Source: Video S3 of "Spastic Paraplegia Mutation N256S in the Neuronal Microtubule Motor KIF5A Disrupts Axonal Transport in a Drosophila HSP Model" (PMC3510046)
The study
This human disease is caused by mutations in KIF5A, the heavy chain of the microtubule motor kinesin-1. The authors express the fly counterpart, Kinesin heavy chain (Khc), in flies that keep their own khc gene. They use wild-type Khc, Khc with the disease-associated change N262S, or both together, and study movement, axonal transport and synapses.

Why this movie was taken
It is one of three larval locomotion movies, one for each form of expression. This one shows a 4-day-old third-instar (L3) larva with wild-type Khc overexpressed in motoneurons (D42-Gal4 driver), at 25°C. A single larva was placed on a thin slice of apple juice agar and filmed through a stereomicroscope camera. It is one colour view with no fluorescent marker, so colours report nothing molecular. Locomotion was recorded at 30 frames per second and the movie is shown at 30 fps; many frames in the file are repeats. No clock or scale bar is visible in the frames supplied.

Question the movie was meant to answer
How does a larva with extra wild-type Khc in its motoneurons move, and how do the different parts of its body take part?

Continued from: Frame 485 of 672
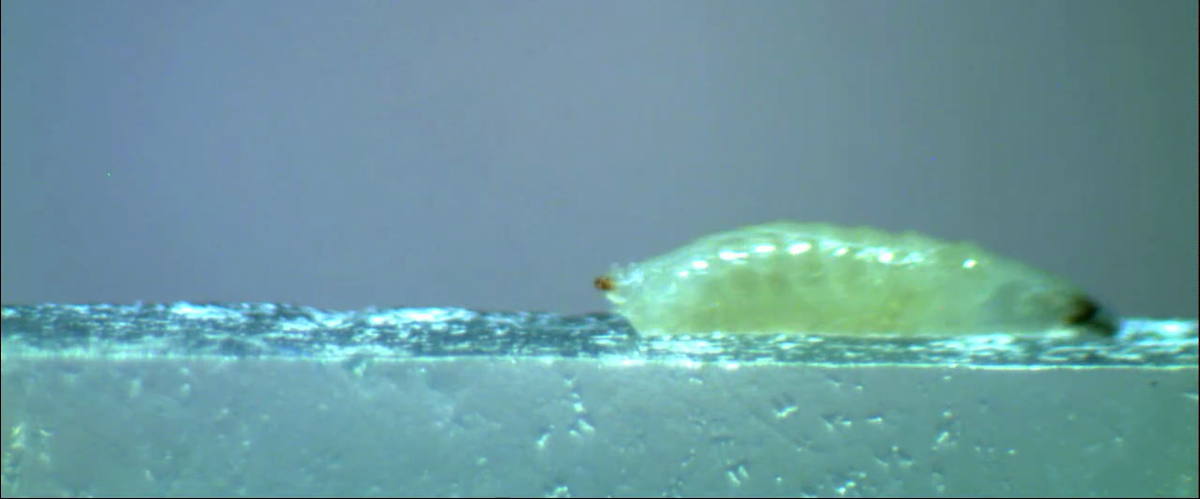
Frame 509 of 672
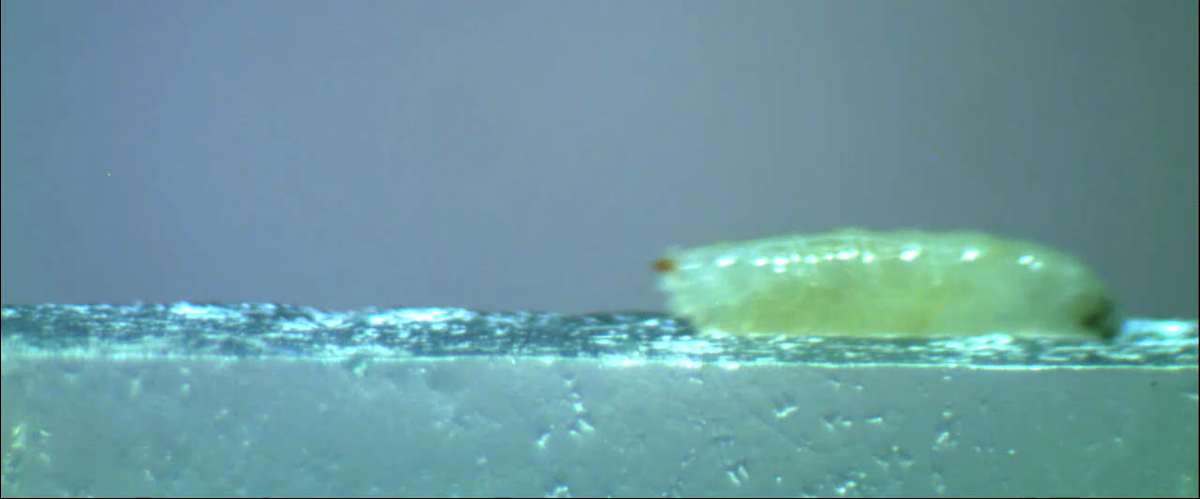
The larva carries the wave begun at the end of the last note through to the front, in under a second and against a planted head, which confirms that a contraction had started behind. The hooks hold nearly the same spot while the hump's crest moves from the rear half past mid-body and leaves a flatter slope behind. The front then shortens into a high, blunt end, probably as its muscles contract and displaced hemolymph fills it.

The tail barely moves at first. Its underside, already back on the agar, stays planted and gives the posterior segments a hold while the spiracles climb gradually. The spiracles then creep and accelerate forward over this fixed underside until the rear wall is upright, and only after that does the underside peel away. Pull again precedes lift. With the head still held, this advance shortens the whole larva by roughly a tenth. The soft head only now begins to round past the hooks, so the tail leads the next stride. With extra wild-type Khc, posterior timing remains consistent.

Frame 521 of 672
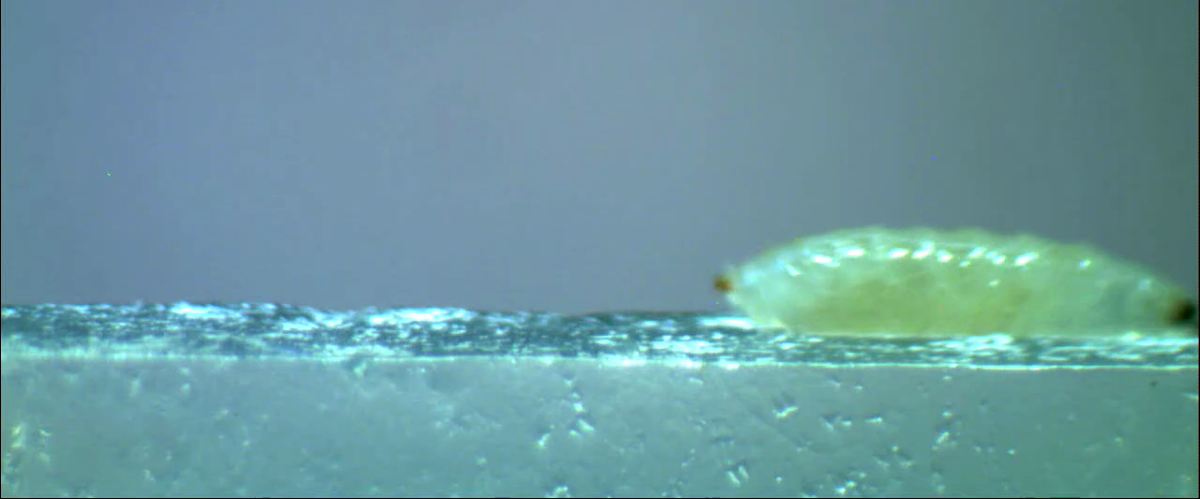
The larva goes through the piston-like phase again in about 0.4 s, with head and tail travelling forward together. At the front, the hooks leave the agar and fold into the head while the soft tip swells ahead of them. The hook skeleton then shoots out nearly level and blurred, and finally tilts down just above the surface. A firm grip isn't visible, and the head has reached the limit of the view, so its full reach can't be judged.

The tail advances fairly evenly, slowing slightly, and its underside peels off the agar. The spiracles rise barely at first, then sink by roughly a fifth of body height, more than in the last two strides but within the range already seen. As the front tapers, the back steepens toward the tail and its crest lies in the rear third. Posterior segments may be starting the next contraction, though anterior relaxation could contribute to this shape. With extra wild-type Khc, the tail lowers on schedule, with no upward flick.

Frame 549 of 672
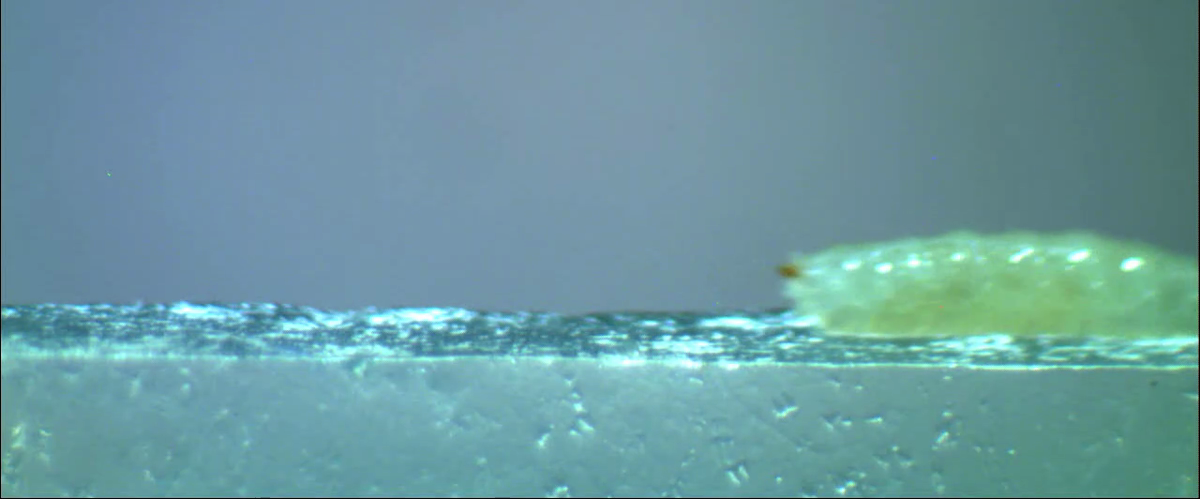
The larva carries another wave forward, confirming that the steeper back in the last note was a contraction starting in the posterior segments. For about the first half of the interval the tail hardly moves and its underside spreads back onto the agar. Meanwhile the hump rises and its crest travels from the rear third past mid-body, leaving a long slope over the relaxing rear segments. The mouth hooks stay low and close to one spot, probably still anchoring the head, though they lie at the limit of the view.

As the wave reaches the front, which becomes high and blunt, the tail jumps forward. It then advances more slowly while its underside peels clear and the spiracles rise only slightly, so pull again precedes lift. The head has now left view, so its release and its match to the tail's advance can't be checked. With extra wild-type Khc, the posterior segments again settle, rest and advance in sequence, with no upward flick.

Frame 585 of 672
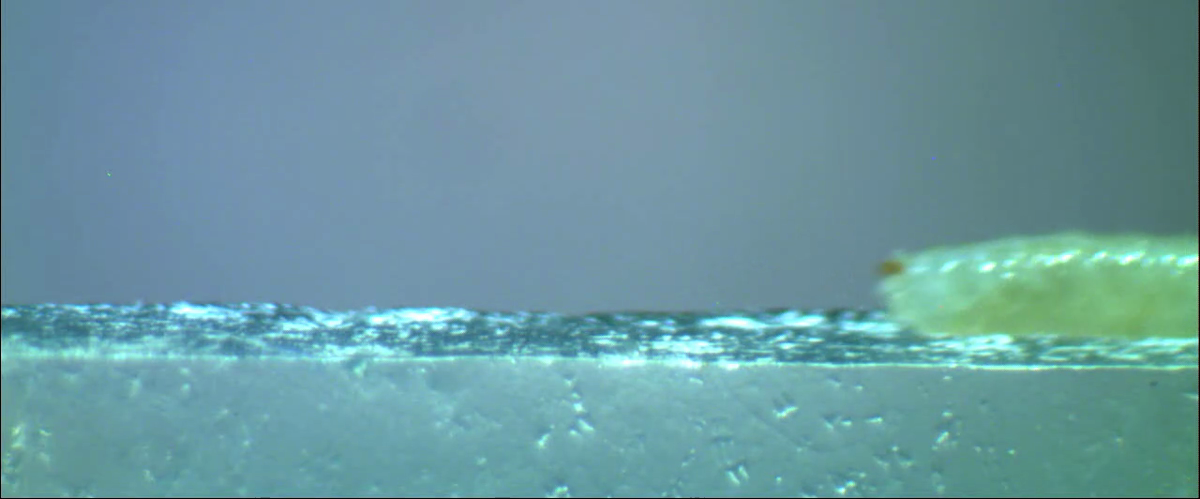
The larva takes its tail through the end of one stride, the start of a new wave, and into the next advance, all in about 1.2 s. The tail first moves quickly for about 0.4 s with its rear underside clear of the agar. As it stops, the spiracles sink by roughly a fifth of body height while the back rises steeply just ahead of them. The two changes happen together, which supports posterior contraction as the cause of the sinking and makes anterior relaxation, offered earlier as a possible contributor, less necessary.

The tail then stays almost still for about half a second. The hump moves forward out of the rear segments, which flatten while the spiracles rise back and the underside settles, probably as these muscles relax and hemolymph refills them. After a short creep the tail jumps forward again, blurred. The front is out of view, so the wave's arrival at the head can only be inferred from earlier strides. With extra wild-type Khc, the posterior segments keep cycling, and the spiracles' rise is only a gradual recovery.

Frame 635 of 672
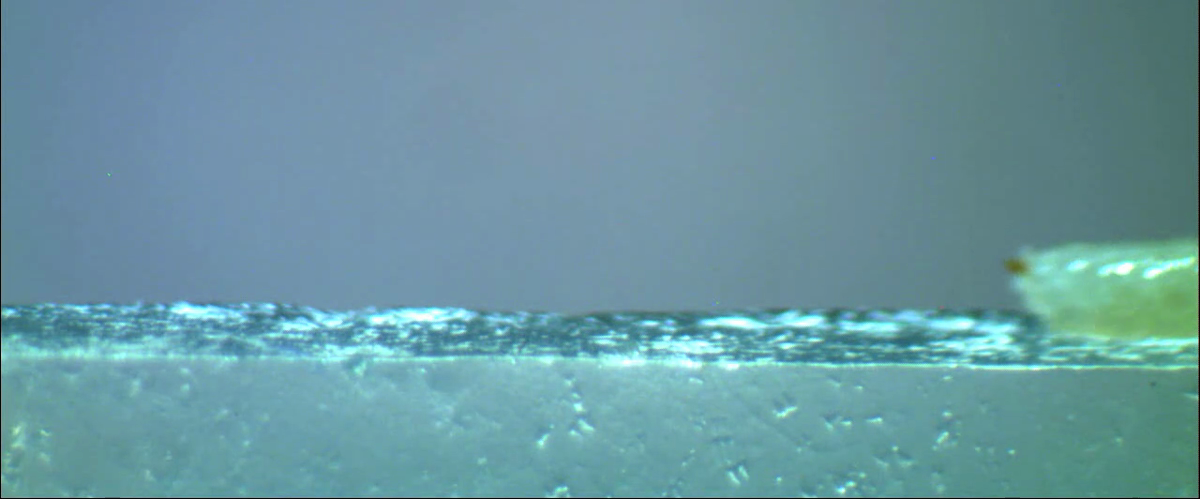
The larva takes its tail through another full cycle of advance, lowering, rest and renewed advance in about 1.7 s. The tail first finishes its forward move and slows. Its underside is then peeled well clear of the agar, the spiracles sink by nearly a fifth of body height, and the back rounds up steeply just ahead of them. This again fits posterior segments contracting to launch a wave, and the dip is about as deep as in the last stride.

The tail then stays nearly still for about half a second. The crest moves forward, leaving a slope that flattens as the underside settles and the spiracles climb back, probably as the rear muscles relax and refill with hemolymph. The tail next advances quickly with a steep rear wall, and its underside starts to peel only afterward, so pull again precedes lift.

With extra wild-type Khc, the spiracles only return to their starting height, without an upward flick. The front is out of view, so head timing can't be checked.

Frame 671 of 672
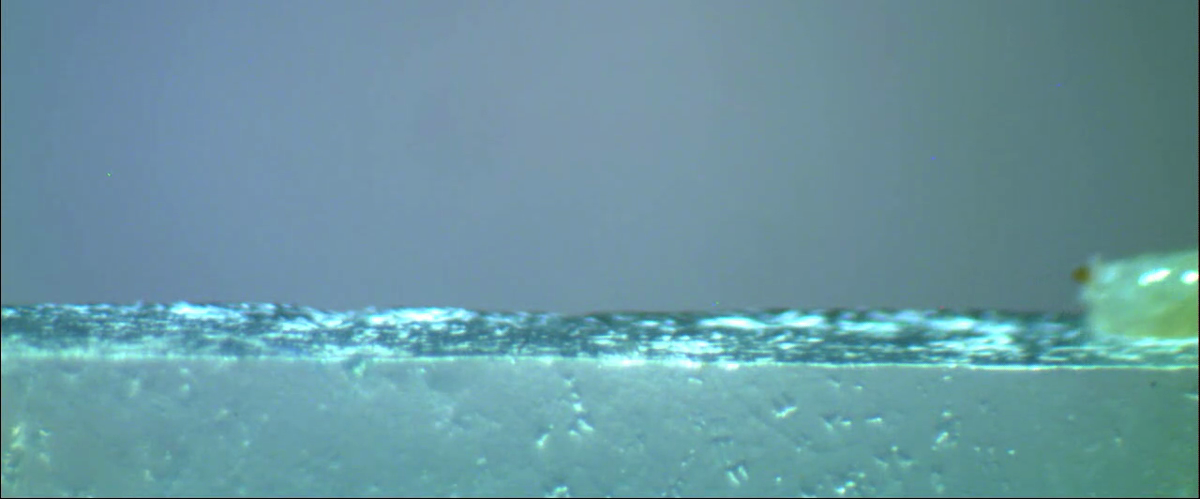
The larva repeats its tail cycle once more as it leaves view, ending as the posterior segments begin another pull. The tail first finishes its advance: its underside peels farther off the agar and the spiracles sink by roughly a fifth of body height. As it slows, the underside settles and the back rises steeply ahead of it, probably because contraction has already left the last segments.

For about half a second the tail only creeps. The spiracles climb back to the height they started from and the slope flattens as the crest passes out of view, as expected if rear muscles relax and refill. The tail then speeds up with a nearly upright rear wall and its underside still down, so pull again precedes lift.

Across the movie, extra wild-type Khc in motoneurons leaves the posterior segments contracting, lowering and resting in rhythm, without an upward flick. Their long-axon synapses evidently still drive muscle, though locomotion alone can't measure axonal transport.

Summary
The larva crawls as a muscular, fluid-filled tube, and it moves from hesitant steps into steady strides. In the first 3 s a slow wave closes up the anterior segments against planted mouth hooks. The trunk in view then stands still for about 2 s while the head makes short steps, each about 6–7% of body length. From about 6 s a faster wave ends the pause, and by about 8.5 s the head step has grown to about a fifth of body length. From about 8.5 s a contraction hump can be followed from the rear third to the front. Between about 10 and 17 s the same stride repeats: the tail settles and rests while the wave passes forward, usually in under a second. As the wave nears the front, the spiracles are pulled ahead over a planted underside, which then peels off the agar, and tail and head advance together in about 0.4–0.5 s. Hemolymph pressure probably inflates the head before muscles thrust the hooks. The head leaves view at about 18 s, but the tail keeps cycling until about 22 s. Over all these strides the tail comes to rest every 1.2–1.7 s and gains about 20–23% of body length each time. Known from other work, motoneurons firing in segmental sequence drive these waves, and third-instar strides last about 1.1 s (PMC9199175). Here they carry extra wild-type Khc, and head, trunk and tail all still take part.

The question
With extra wild-type Khc, this larva moves forward by repeated tail-to-head waves, and every body region joins. The hooks anchor the front, the trunk carries the wave and keeps ground contact, and the posterior segments lower, rest and advance in time with the head. The tail shows no sustained raised posture or upward flick: its spiracles stay within about a third of body height. In the companion movie of a larva expressing wild-type and N262S Khc together, the tail tip swings through more than one body height, and the N262S larva stays in one place with only its head moving. Frames 293–521 show the coordination best, because both ends are visible; frames 549–671 support continued tail cycling. For this larva the answer is clear. For the genotype it is partial: there is one animal per form, no driver-only control, no scale, and no direct view of axonal transport or synapses. The hesitant start cannot be assigned to the genotype.

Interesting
1. The head often extends in two strokes, with the hooks thrusting, drawing back or pausing, then planting (frames 293–317, 351–387, 473–485). Early on it even steps while the trunk in view is still (frames 105–117, 171–175). The extra strokes may sense or test the substrate. I am fairly sure of the pattern but unsure of its function; a new image comes only about every 0.13 s, so fast strokes are poorly resolved. High-speed filming on agar of different stiffness, with mouthpart sensory neurons silenced, would test it.

2. The tail's forward pull precedes its full lift, and the spiracles dip by about a tenth to a third of body height as a new hump rises ahead, then recover (frames 395–419, 435–457, 473–497, 513–533, 553–577, 593–615, 635–655). Longitudinal contraction may pull first, with lift and tapering following. I am moderately sure of the order, but not of the muscles. Calcium imaging in identified posterior muscles could resolve it.

3. The tail often starts forward before the hooks leave their foothold (frames 281–293, 333–337, 379–387, 497–505). The next stride may be triggered centrally, by feedback, or by mechanical coupling as the wave reaches the head, as the piston model holds (PMC9199175), rather than by head release. I am moderately sure of the timing only. Briefly silencing anterior motoneurons or proprioceptors with light should separate these.

